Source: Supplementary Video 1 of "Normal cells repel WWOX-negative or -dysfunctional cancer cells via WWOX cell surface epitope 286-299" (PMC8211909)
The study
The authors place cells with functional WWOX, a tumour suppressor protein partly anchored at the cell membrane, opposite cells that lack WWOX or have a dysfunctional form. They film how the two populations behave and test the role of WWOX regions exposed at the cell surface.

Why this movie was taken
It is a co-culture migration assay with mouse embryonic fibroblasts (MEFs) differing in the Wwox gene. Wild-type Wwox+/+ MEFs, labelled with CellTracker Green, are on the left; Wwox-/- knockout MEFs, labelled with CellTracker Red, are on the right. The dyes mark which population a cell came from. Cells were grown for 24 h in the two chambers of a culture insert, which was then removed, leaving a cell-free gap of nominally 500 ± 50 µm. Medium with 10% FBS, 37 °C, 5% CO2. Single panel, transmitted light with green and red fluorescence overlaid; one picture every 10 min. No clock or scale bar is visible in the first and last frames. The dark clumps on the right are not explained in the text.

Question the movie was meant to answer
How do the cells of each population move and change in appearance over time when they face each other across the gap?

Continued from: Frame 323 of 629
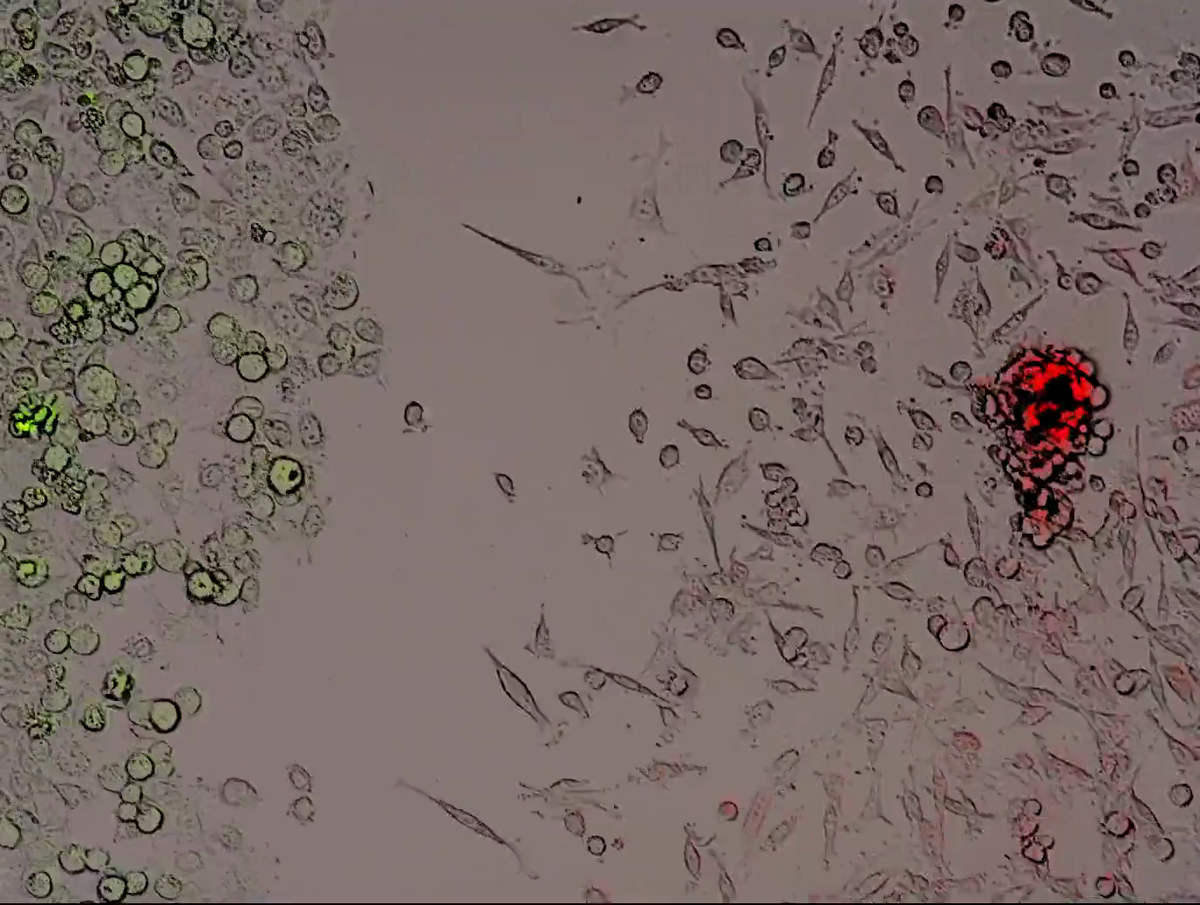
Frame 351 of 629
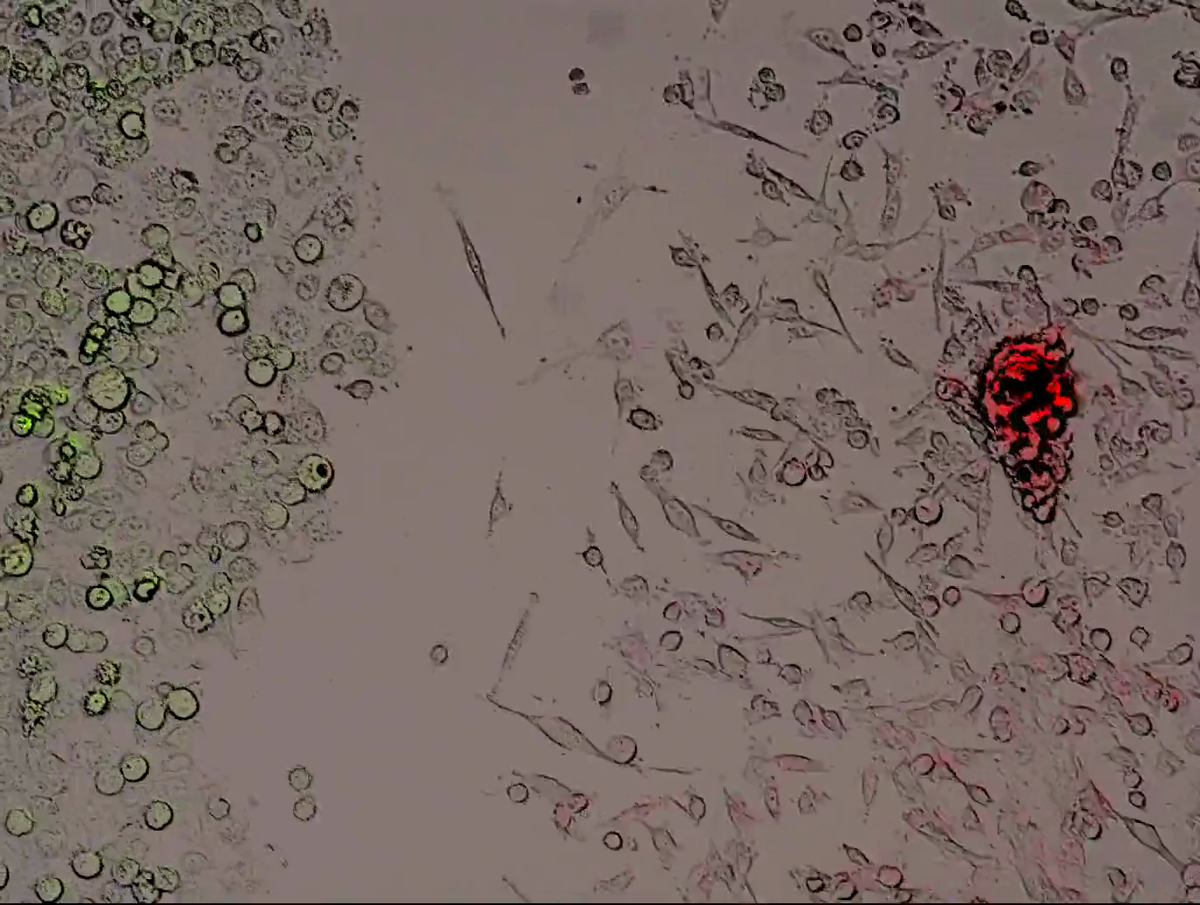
The first Wwox-/- scout reaches the wild-type margin. Over these 1 h 10 min, the small rounded leader hovers just short of the wild-type cells, then crosses the remaining gap mostly in the last 20–30 min. Residual dye no longer marks it, but it can be followed from picture to picture, and by the end it sits against the wild-type edge as an irregular cell with a short process.

Other scouts do not follow that route. The long spindle first pointing at the wild-type cells shortens, throws out competing processes and, by about 45 min, turns to lie along the gap, where it stays. Its polarity axis has been reset some 50–80 µm short of the nearest wild-type cells. Earlier work described Wwox-/- MEFs probing wild-type MEFs from 10–50 µm and then backing away (PMC6529460), so a repulsive cue is possible, but random reorientation would look the same. Near the top, another spindle extends toward the wild-type side, then withdraws and rounds by about 40 min; two small round cells there by the end suggest mitosis.

Wild-type cells edge forward only slightly, and their large rosette loosens. The isolated daughter pair stays round and almost stationary. The knockout teardrop tapers and compacts, as continued contraction would produce.

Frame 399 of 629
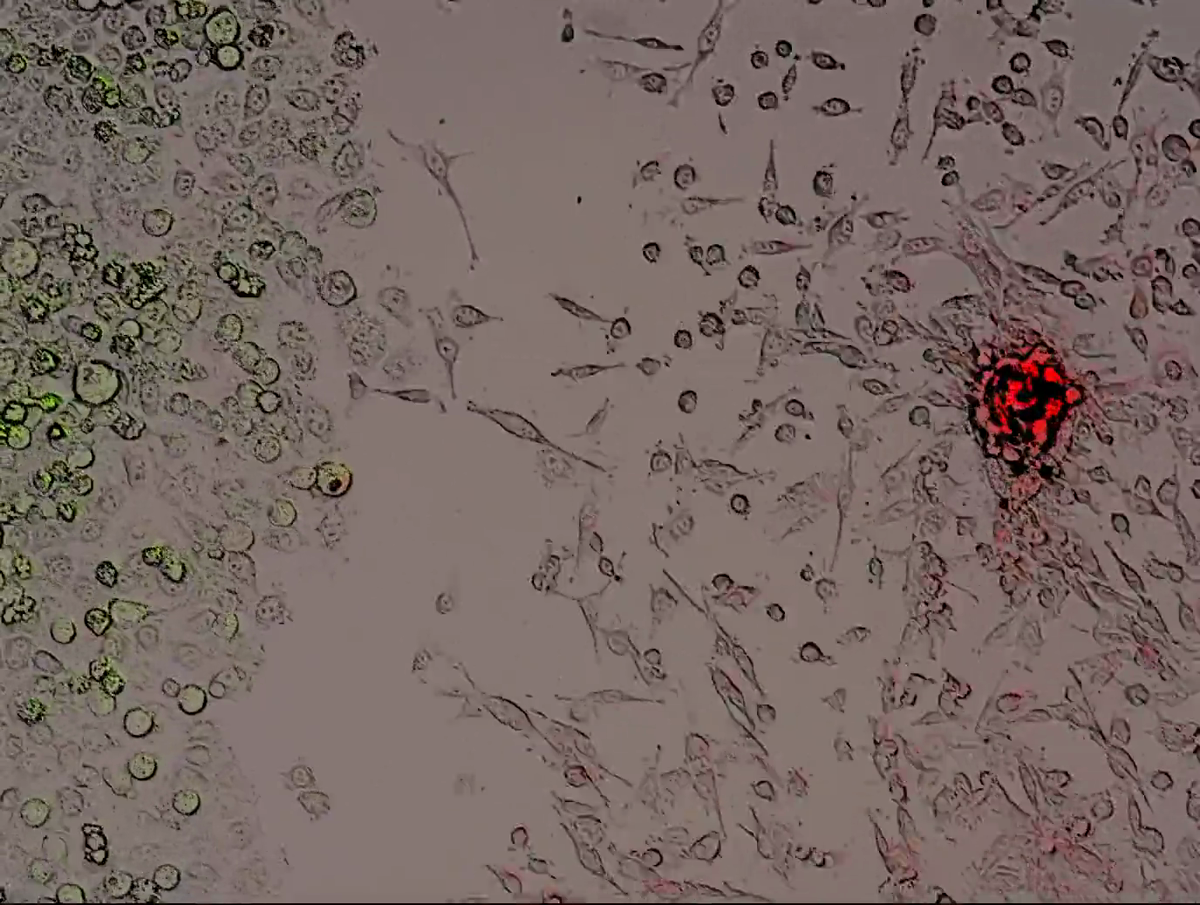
The first knockout scout to touch the wild-type margin divides there, and its daughters turn back toward the gap. Over these 2 h, the Wwox-/- cell rounds within about 20 min and presses against a round wild-type cell. It furrows at about 1 h 10 min and is two cells ten minutes later. The daughters part on a thin bridge, and by the end both are spindles, the outer one pointing back across the gap. Earlier work also described knockout cells dividing after meeting wild-type cells, with a daughter heading home (PMC6529460). One division cannot show whether contact triggered it or it was simply due.

Other scouts arrive without one shared response. A thinly spread Wwox-/- cell flattens in mid-gap by about 1 h, a very long spindle stretches behind it, and spindles and forked cells gather near the bulge. The uppermost spindle sprouts competing arms by about 40 min and then stays nearly in place, while a round scout lower down is a spindle within 20 min but has shortened by the end.

The wild-type sheet advances little, although its isolated daughter pair becomes irregular, probably regaining grip. The knockout teardrop rounds into a ball; its tail loosens into spread cells, and neighbours form strands leading to it, perhaps aligned by its pull.

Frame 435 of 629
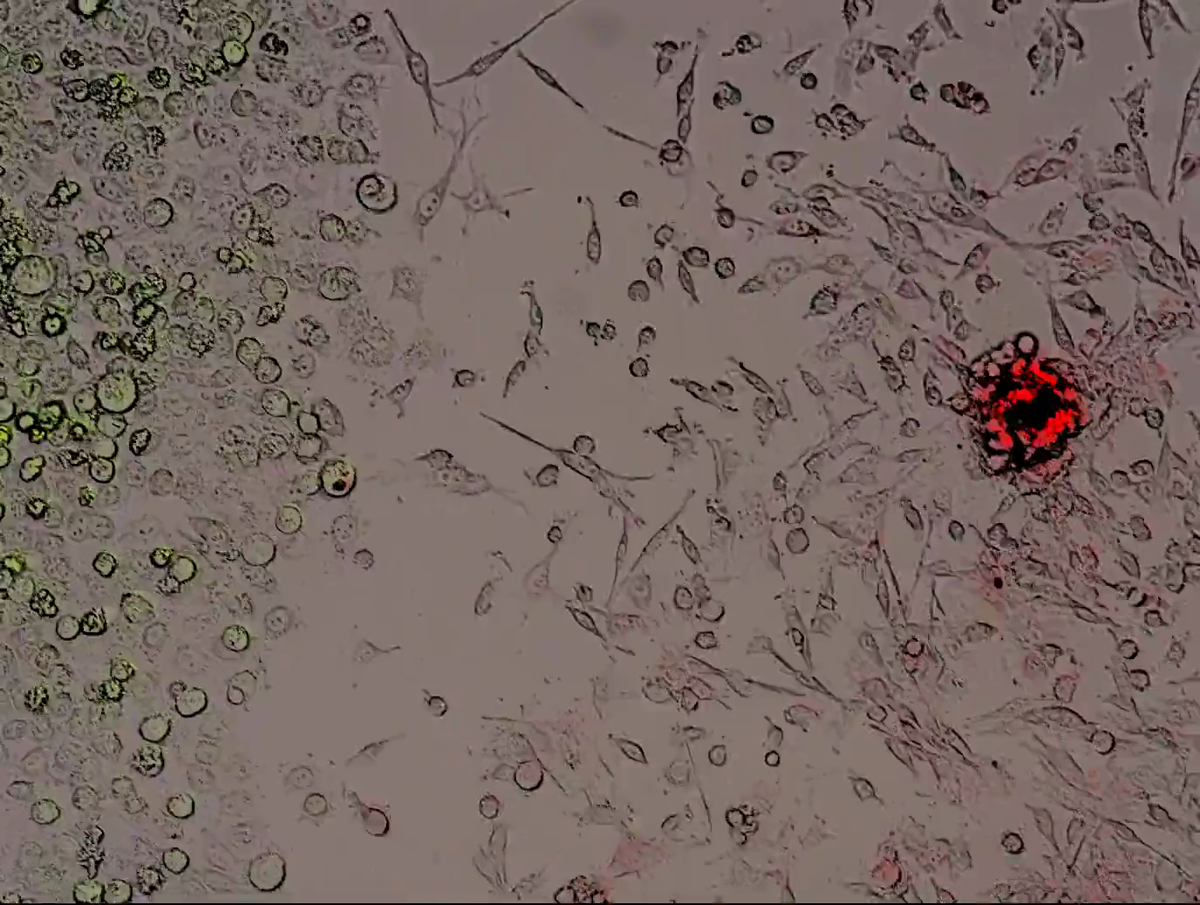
Knockout scouts reach several sites beside the wild-type margin, but they neither settle there nor merge with it. Over these 1 h 30 min, the cells at the wild-type bulge rearrange instead of pressing in. Two small cells just off the margin, probably the first arrival's daughters, keep rounding and re-elongating without entering. Others stretch into long forked spindles by about 45 min, and the very long spindle ends slightly farther back, with branching processes. Reorientation on contact is possible, but ordinary exploratory migration would look similar. Higher up, two or three more spindles enter from about 30 min and extend long opposing processes. In the lower gap, a faintly dyed knockout cell comes beside the isolated daughter pair, one of which is round.

The wild-type sheet barely advances. A large cell at its edge balloons abruptly at about 40 min: a clear bubble fills it and pushes its contents into a dark crescent, and it stays so. Such swelling indicates injury rather than mitosis. Wild-type MEFs facing Wwox-/- cells have been reported to die (PMC6529460), and knockout spindles lie nearby, but one cell shows no cause.

The knockout ball loses most of its tail and nearby strands as surrounding cells spread, suggesting its pull on them has weakened. By about 50 min, a clear swelling bulges from its surface, then shrinks: probably a large bleb or a swollen, dying cell.

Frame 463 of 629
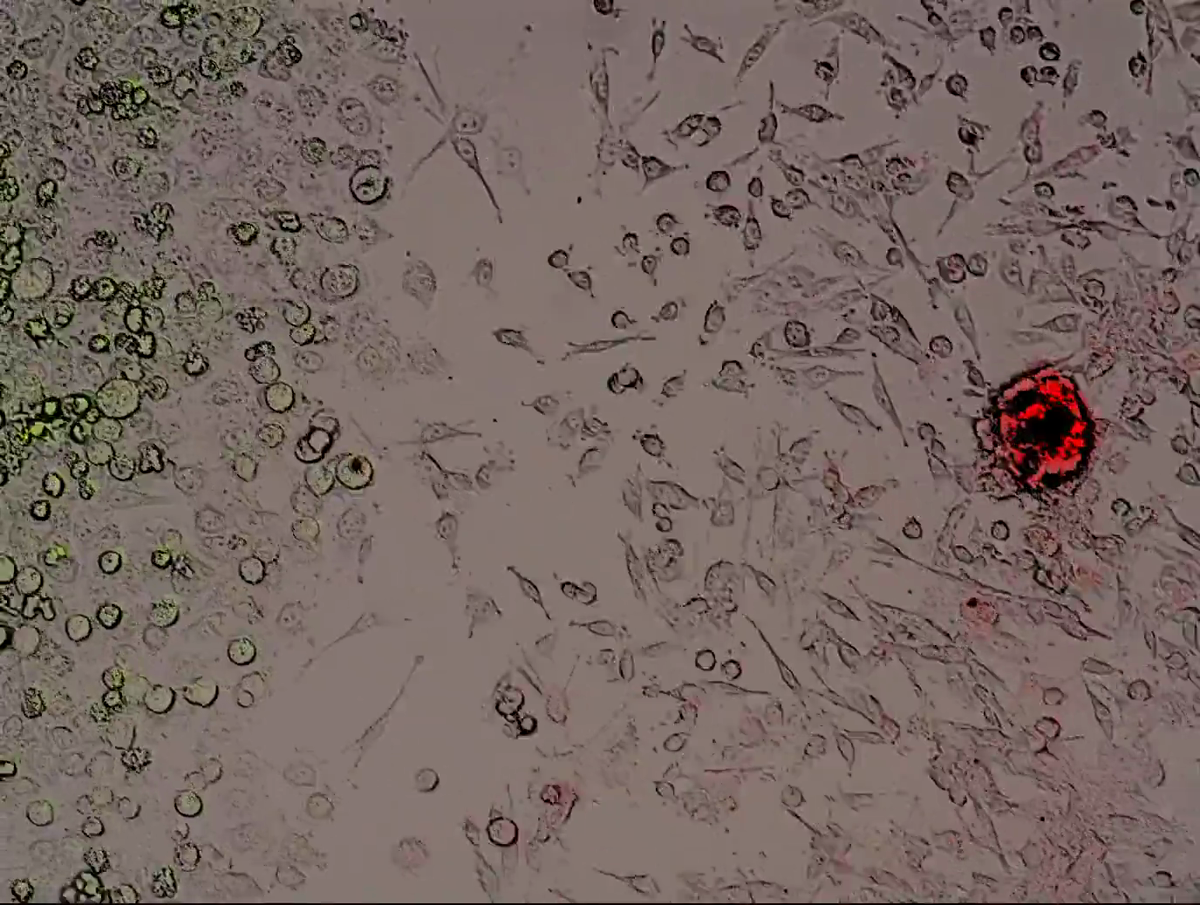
The knockout aggregate now compacts into a smoother ball while Wwox-/- scouts keep probing and retreating beside the wild-type margin. Over these 1 h 10 min, round cells and bumps on the ball's surface become less distinct, probably through tighter cell-cell adhesion and cortical contraction, though some could have shed. Its clear swelling persists until about 40 min and is gone by about 50 min. It therefore lasted more than an hour in all, far longer than an ordinary bleb, favouring a swollen cell. On the ball's gap side, some aligned spindles give way to shorter, variably oriented cells, while spindles farther below it stay aligned.

At the upper wild-type bulge, the long spindles shorten or branch into a star-like group without entering the sheet. In the lower gap, the dye-bearing knockout cell beside the daughter pair moves back within about 20 min, while another spindle later elongates nearby. Contact repulsion or ordinary polarity switching could explain this. Beyond them, round knockout cells give way by about 50 min to a tight cluster of four or five lobes, possibly another multipolar division.

The wild-type front hardly moves. Its ballooned edge cell keeps its clear bubble and dark crescent throughout, now for about 2 h, which argues further against mitosis.

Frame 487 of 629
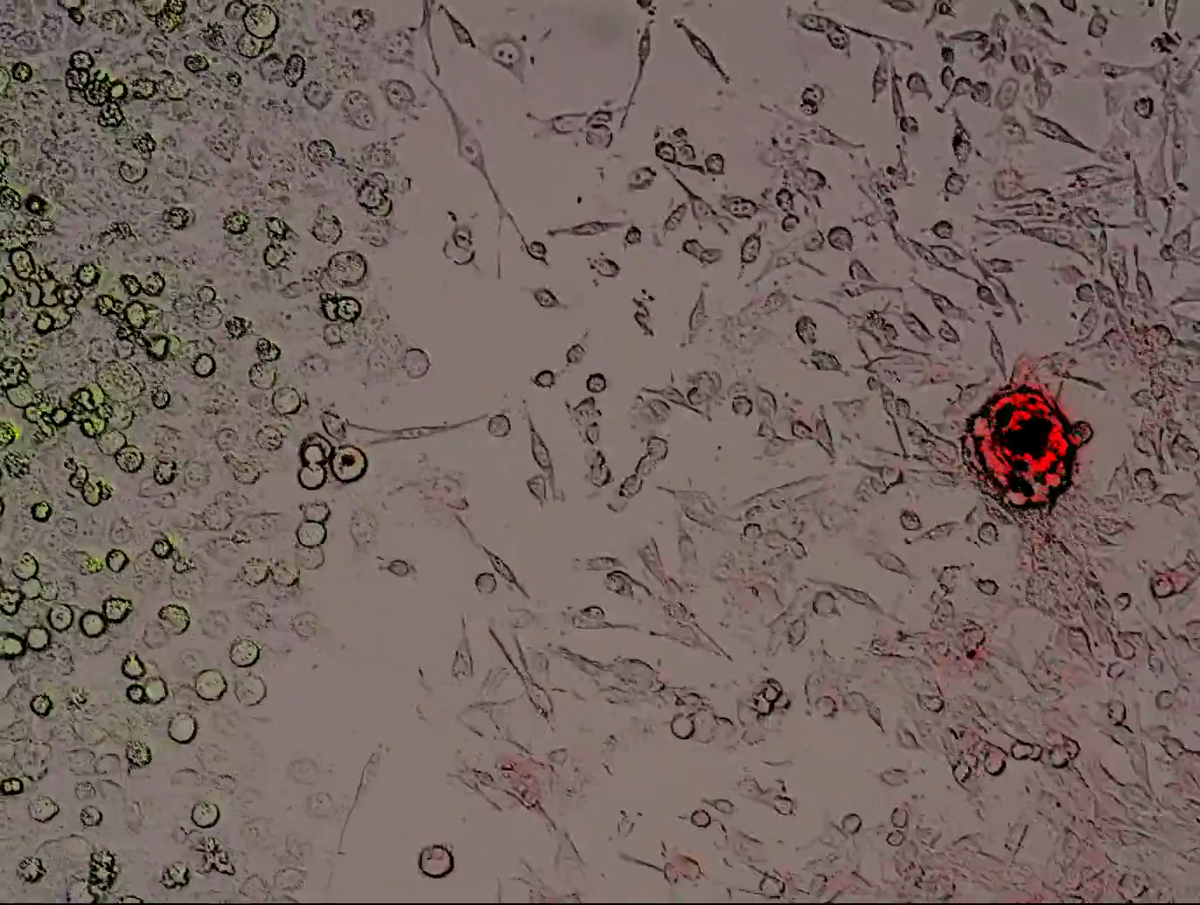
The Wwox-/- scouts now stretch into very long spindles along and up to the wild-type margin, yet none visibly enters the sheet. Over these 60 min, the star-like group at the upper bulge resolves: one cell draws out an extremely long process within about 20 min and stays extended, lying largely parallel to the front. Lower down, a scout lengthens across the gap from about 20–30 min, one end apparently touching the wild-type rosette with the particle-bearing cell. Adhesions holding both ends while the cell elongates would cause this; blocked entry is possible, but not proven.

In the lower gap, a dye-bearing knockout cell first edges toward the wild-type side as a short spindle, then rounds by about 40 min and lies slightly farther back by the end; rounding this recent could be mitotic. Much of the strip beside the wild-type edge remains open.

The wild-type front barely moves. Its ballooned edge cell loses its clear bubble between about 30 and 40 min and collapses into a group of small irregular bodies, as expected if the swollen cell ruptured or died rather than divided. Near the knockout ball, dye-bearing cells fan from its top, suggesting that some are regaining substrate grip.

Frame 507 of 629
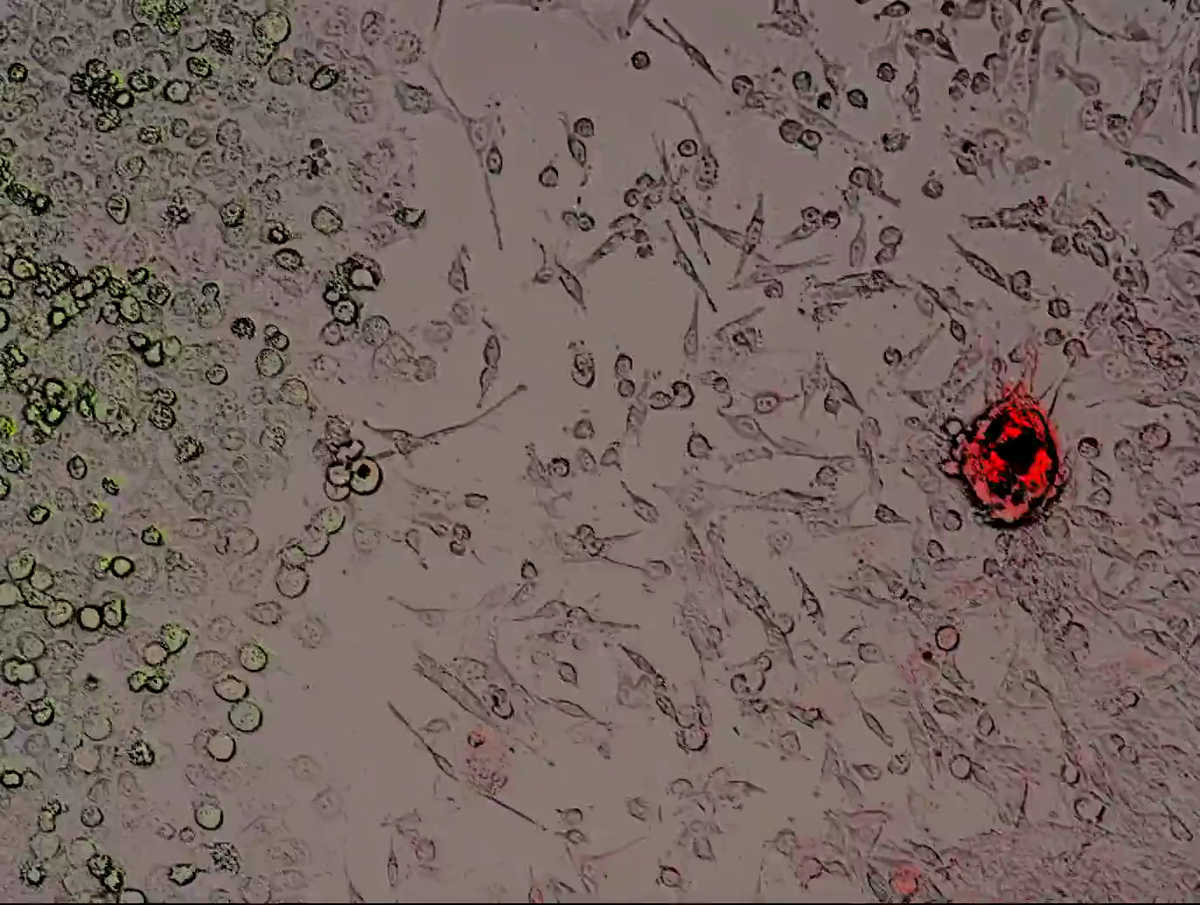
A knockout cell in the lower gap divides abnormally while other Wwox-/- scouts press closer to the wild-type margin. The dye-bearing cell, round for only about 20 min, opens within 10 min into a clean three-lobed trefoil, then a tight cluster; by 50 min its site holds small, spreading cells. Rounding of ordinary mitotic length, three even lobes and products that spread make a multipolar mitosis much likelier than blebbing death. In other mouse cells, tetraploidy with lost p53 function promotes such divisions (PMC3208627), but one event does not tie this to WWOX loss.

The spindle touching the wild-type rosette keeps its rear process stretched while its body moves up against the rosette. The rosette's cells crowd together and turn irregular after about 30 min, perhaps pulled, pushed or failing, but none clearly lets the spindle in.

More knockout cells switch from round to spindle in mid-gap, and a very long one crosses the lower gap, narrowing the open strip. The wild-type front still barely advances; a rounded group at its bulge becomes dense and irregular, and a cell behind it breaks into small dark bodies, so some wild-type cells are probably dying. The knockout ball shifts slightly toward the gap.

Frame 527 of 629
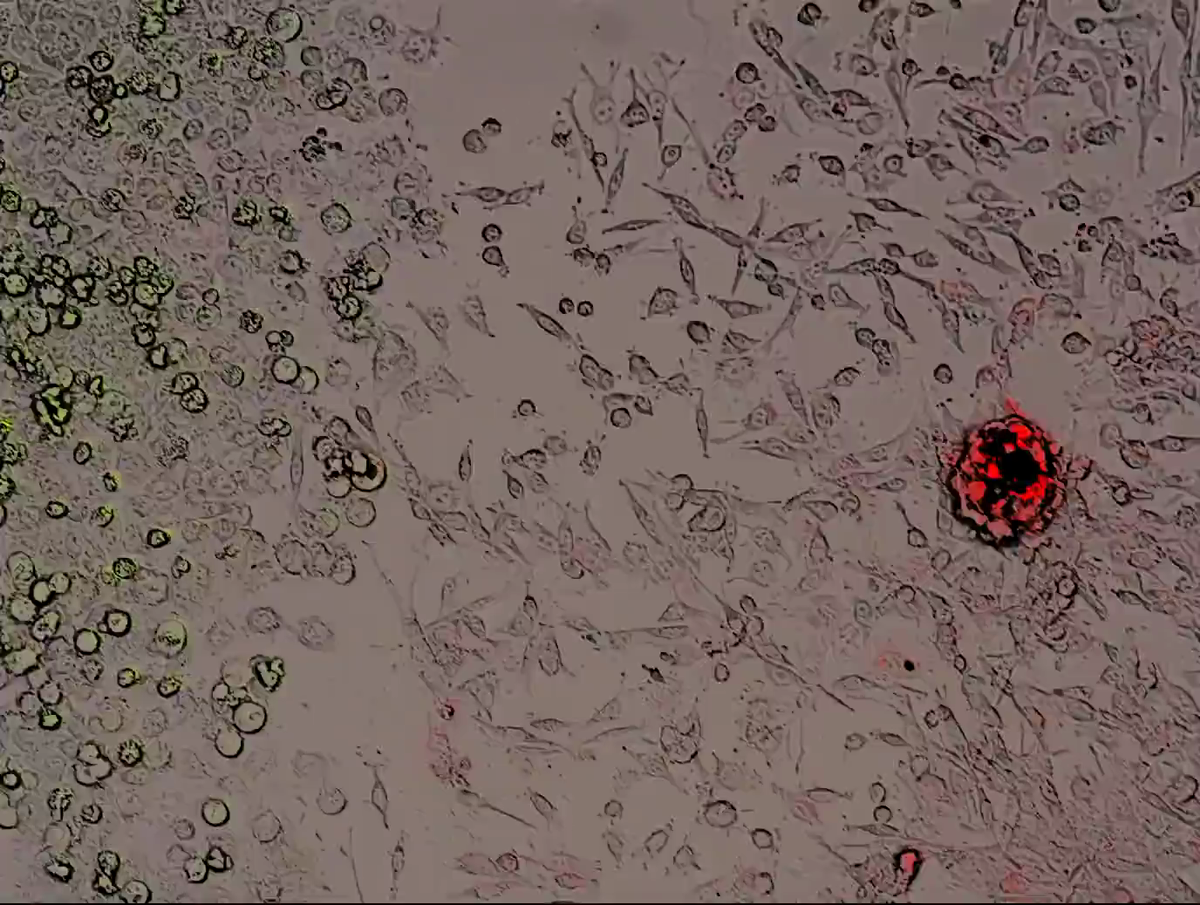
The Wwox-/- scouts now give up several of their longest extensions while more knockout cells fill the gap behind them. Over these 50 min, the scout at the wild-type rosette loses its long rear process within about 20 min, as a cell does when rear adhesions release. The very long spindle at the upper bulge shortens from about 30 min, and another in the lower gap late on. Retraction also occurs away from contact, so repulsion is unproven. A slender spindle appears among the wild-type cells just behind the rosette at about 30 min and stays; its origin is uncertain, so entry by a knockout cell cannot be excluded.

Knockout spindles now gather beside the rosette. Behind them, two neighbouring round cells appear to become four by about 40 min, suggesting division helps fill the gap. In the lower gap, the products of the three-way division elongate into a chain of spindles within 20 min, so they survived it at least briefly.

The ball's dye-bearing fan withdraws or detaches by about 40 min, leaving a smoother aggregate and a few faintly dyed cells apart from it. The regained grip was therefore only partly lasting.

The wild-type front barely advances; its dense bulge group becomes bumpier, strengthening the case for dying cells.

